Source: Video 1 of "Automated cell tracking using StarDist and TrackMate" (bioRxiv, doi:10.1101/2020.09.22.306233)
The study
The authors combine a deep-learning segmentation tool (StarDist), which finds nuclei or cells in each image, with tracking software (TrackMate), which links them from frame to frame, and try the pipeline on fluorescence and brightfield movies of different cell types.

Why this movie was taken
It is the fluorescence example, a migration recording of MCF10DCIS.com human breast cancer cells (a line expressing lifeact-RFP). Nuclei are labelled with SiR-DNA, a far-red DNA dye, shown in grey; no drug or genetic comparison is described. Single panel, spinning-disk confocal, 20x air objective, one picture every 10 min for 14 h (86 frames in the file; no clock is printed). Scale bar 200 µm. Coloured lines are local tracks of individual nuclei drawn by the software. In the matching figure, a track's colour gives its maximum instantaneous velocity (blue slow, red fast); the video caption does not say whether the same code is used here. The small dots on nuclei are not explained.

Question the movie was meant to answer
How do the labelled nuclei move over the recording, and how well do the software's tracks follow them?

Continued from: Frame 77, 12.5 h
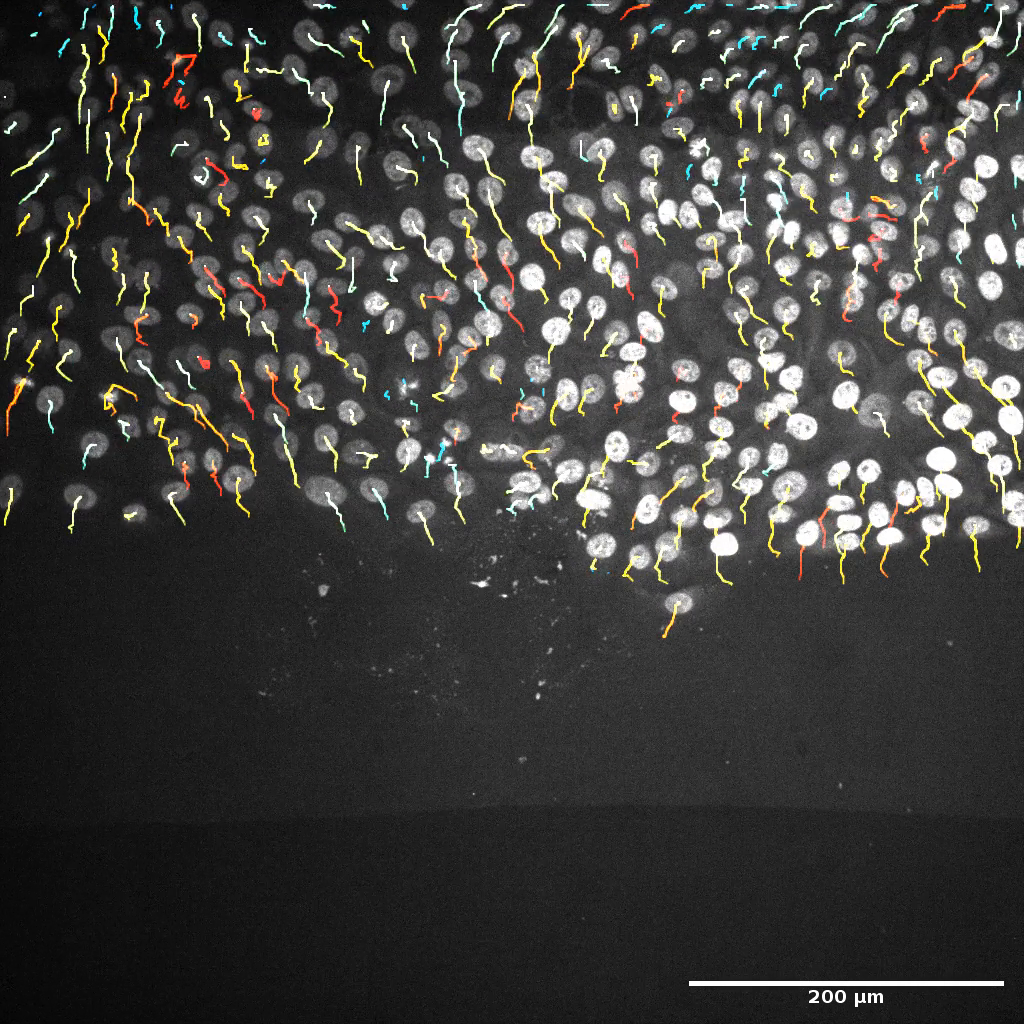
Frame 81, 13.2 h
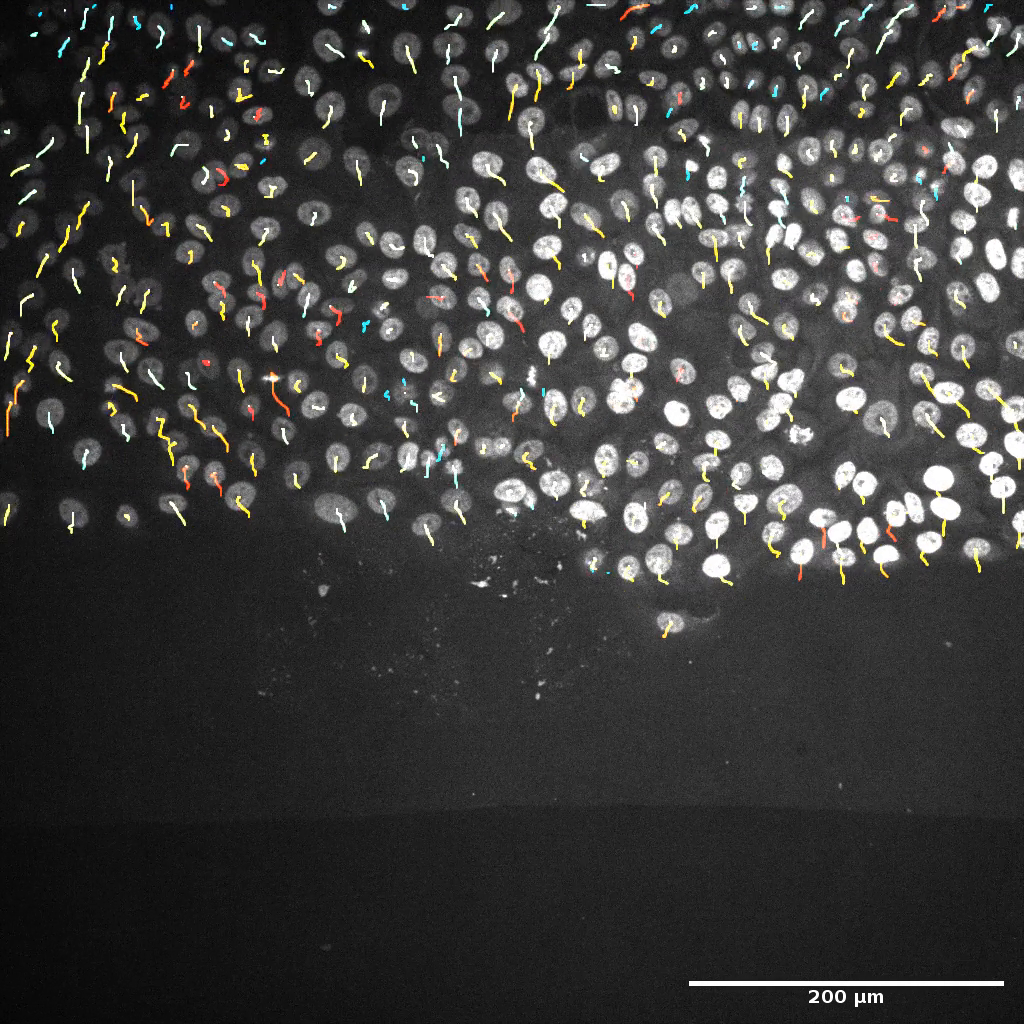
The sheet keeps advancing while several cells, including one at its front, show mitotic chromatin. The farthest leader gained about 13 µm (20 µm per hour), mostly after 12.8 h, against roughly 7-9 µm for the followers behind it and 9-14 µm for the strongly stained front cluster. About 40 µm now separates its nucleus from the nearest follower, nearly twice the distance at 9.7 h, so it is stretching away from the sheet. The faint haze around its nucleus, earlier spread to both sides, now trails mainly sideways and back as a thin extension, probably a stretched edge still held by neighbours.

Well behind the cluster, the spiky nucleus compacted and then elongated into what look like two small bodies, probably separating chromatids. Another nucleus in the cluster kept a rounded outline until 13.0 h, then broke into spiky clumps by 13.2 h, as in prometaphase, and carries no track. A front nucleus beside the debris also became clumped, and two compact bars farther back suggest metaphase plates. Death remains possible for each.

Forward tracks are shorter because the recording is near its end, not because cells slowed.

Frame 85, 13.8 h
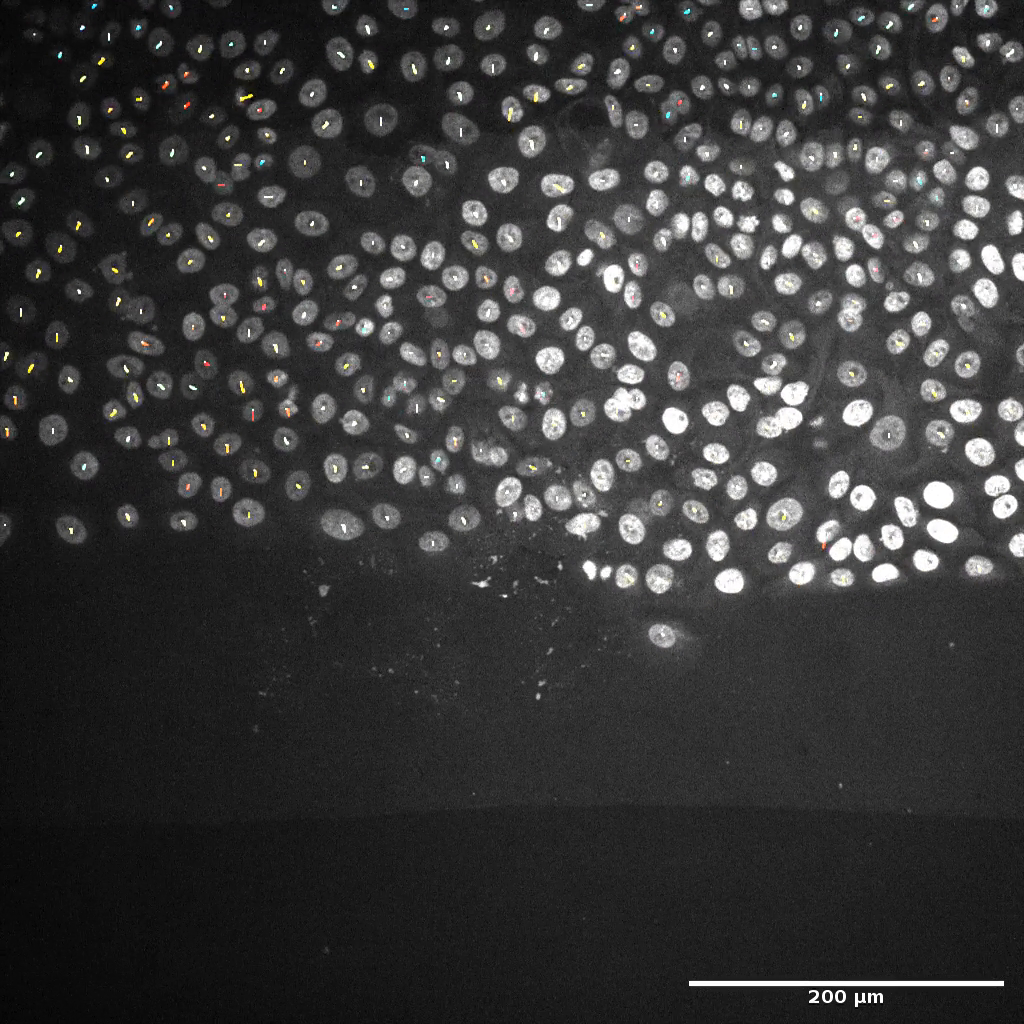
The sheet keeps advancing in its last 40 min, but its leader slows while the cells behind catch up. The farthest leader gained only about 8 µm and nearly stopped after 13.5 h, against 6-12 µm for followers close behind, 11-14 µm for the strongly stained front cluster and mostly 9-12 µm on the far side. Its thin trailing extension shrank to a short haze, so the stretched edge probably retracted or let go.

Several mitoses progress to separation. The spiky nucleus in the cluster became a bar by 13.3 h, dimmed, and now shows two faint parallel bars about 14 µm apart, consistent with anaphase in a rounded cell partly out of focus; it remains untracked. Beside the debris, the clumped front nucleus dimmed and is now two bodies about 11 µm apart, matching two tracks already drawn there. Both farther-back bars also split into pairs, at about 13.4 and 13.6 h, with tracks at the daughters. This favours division over death in all four. Another nucleus, at the cluster's rear, turned spiky and remains so, probably in prometaphase.

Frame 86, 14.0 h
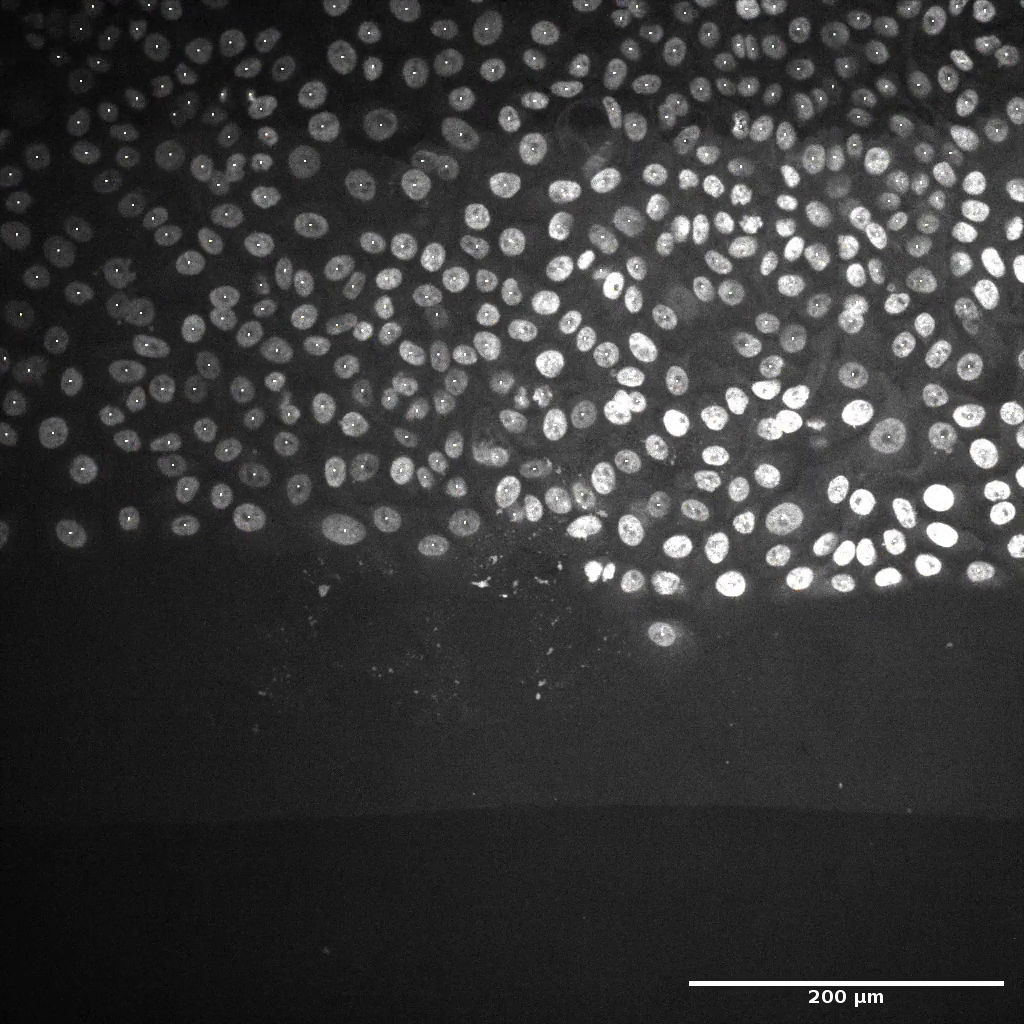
The sheet keeps advancing by a few micrometres while its farthest leader has stalled. Front nuclei on both sides gained roughly 2-4 µm, but the leader showed no net forward movement, so followers closed in slightly. It may be held back by its neighbours or re-forming its protrusion, which a nuclear dye cannot show.

Beside the debris, the two sister bodies kept about 10 µm apart but became fuller, which fits chromatin decondensing as daughter nuclei re-form and strengthens division over death. In the cluster, the two faint anaphase-like bars remain, the forward one dimmer, probably a tilted or partly out-of-focus spindle. The spiky nucleus at the cluster's rear has formed no clear plate, so it is probably still in prometaphase.

Nearly every track line is gone in this last frame, leaving dots, because no upcoming positions remain to draw. Overall, tracking looked reliable for separated nuclei and weakest with crowding, fading and mitosis.

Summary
MCF10DCIS.com cells migrated as a connected epithelial sheet into open substrate. Front nuclei advanced throughout, and rows behind followed, which fits junctional pulling, rear pressure or both. Over 14 h the strongly stained cluster's front gained about 240-250 µm (17-18 µm per hour), the far end about 210-230 µm and the middle, which met the debris, about 185-200 µm. The cluster began behind the middle and finished ahead.

Coordination varied: nuclei near the front kept direction, while some deeper ones on the far side moved sideways or curled at 6.1 h. From about 7 h a few foremost cells lengthened their lead, and by 11.9 h one led alone; its nucleus was 40 µm from the nearest follower at 13.2 h, and it stalled at 13.8-14.0 h. On the far side, another leader kept about 30 µm of lead until it divided at 10.0-10.7 h, then lost it by 11.9 h. Some cluster nuclei flattened reversibly, probably under compression. Cells beside the bright debris slowed from 11.9 h.

Cells divided throughout. Condensed chromatin became bars and then paired bodies near and behind the cluster (3.3-4.0, 6.3-7.1, 10.2-11.9 h), at mid-depth (8.7-9.7 h), in the bay (9.4-10.2 h), at the far front (10.0-12.5 h) and beside the debris (13.0-14.0 h).

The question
The movie answers the first part clearly: nuclei move mainly toward open space. On the far side the front is fastest, up to about 7 h, with slower, tangled paths behind. On the cluster side, rows 80-260 µm back moved as fast as the front (about 21 against 18 µm per hour at 8-10 h) and just as straight.

It answers the second part partly. Lines show only the next 1.6 h or so of movement. In five sampled frames, 86-98% of the nuclei that could be followed lay on a drawn line 0.5-1.5 h later, against roughly 20-35% expected by overlap. This tests position rather than identity. Many daughters also followed lines drawn in advance. Failures included tracks that broke or ended during fading and mitosis, and long sideways links in the front cluster and near the debris at 11.2-11.9 h. Without manually tracked nuclei, no error rate can be given. The 14.0 h frame shows positions but almost no tracks.

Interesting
A single leader emerged, stretched away from its followers, then stalled. It may have gained traction and later been restrained by neighbours or lost its protrusion; in other epithelia, followers pull on and help select leaders (PMC6110746). I am confident of the motion, not the cause. Imaging the line's lifeact-RFP with traction-force microscopy, then ablating the leader or weakening E-cadherin junctions, would test this.

The far-side leader lost its lead as it divided. Mitotic rounding may cost a leader its traction, but it had already slowed at about 9 h, and this is one cell. Comparing many dividing and non-dividing leaders, or blocking mitotic entry, would test it.

The strongly stained region overtook the middle. Brightness here is a weak guide to biology: the empty substrate is also more than twice as bright on that side, and nuclei look brighter wherever they enter well-lit areas, although the first cluster exceeded this. The debris, not the dye, may explain the slower middle. Flat-field correction, repeat fields and an independent nuclear marker such as H2B would separate these.

Individual divisions are well supported, but a late rise is not: nuclei in view roughly doubled, from about 165 to 380, so more mitoses are expected. SiR-DNA can itself damage DNA and delay mitotic entry (PMC5962532). Counting mitoses per nucleus by distance from the front, with a non-migrating control and lower dye or light, would test whether advance promotes division.

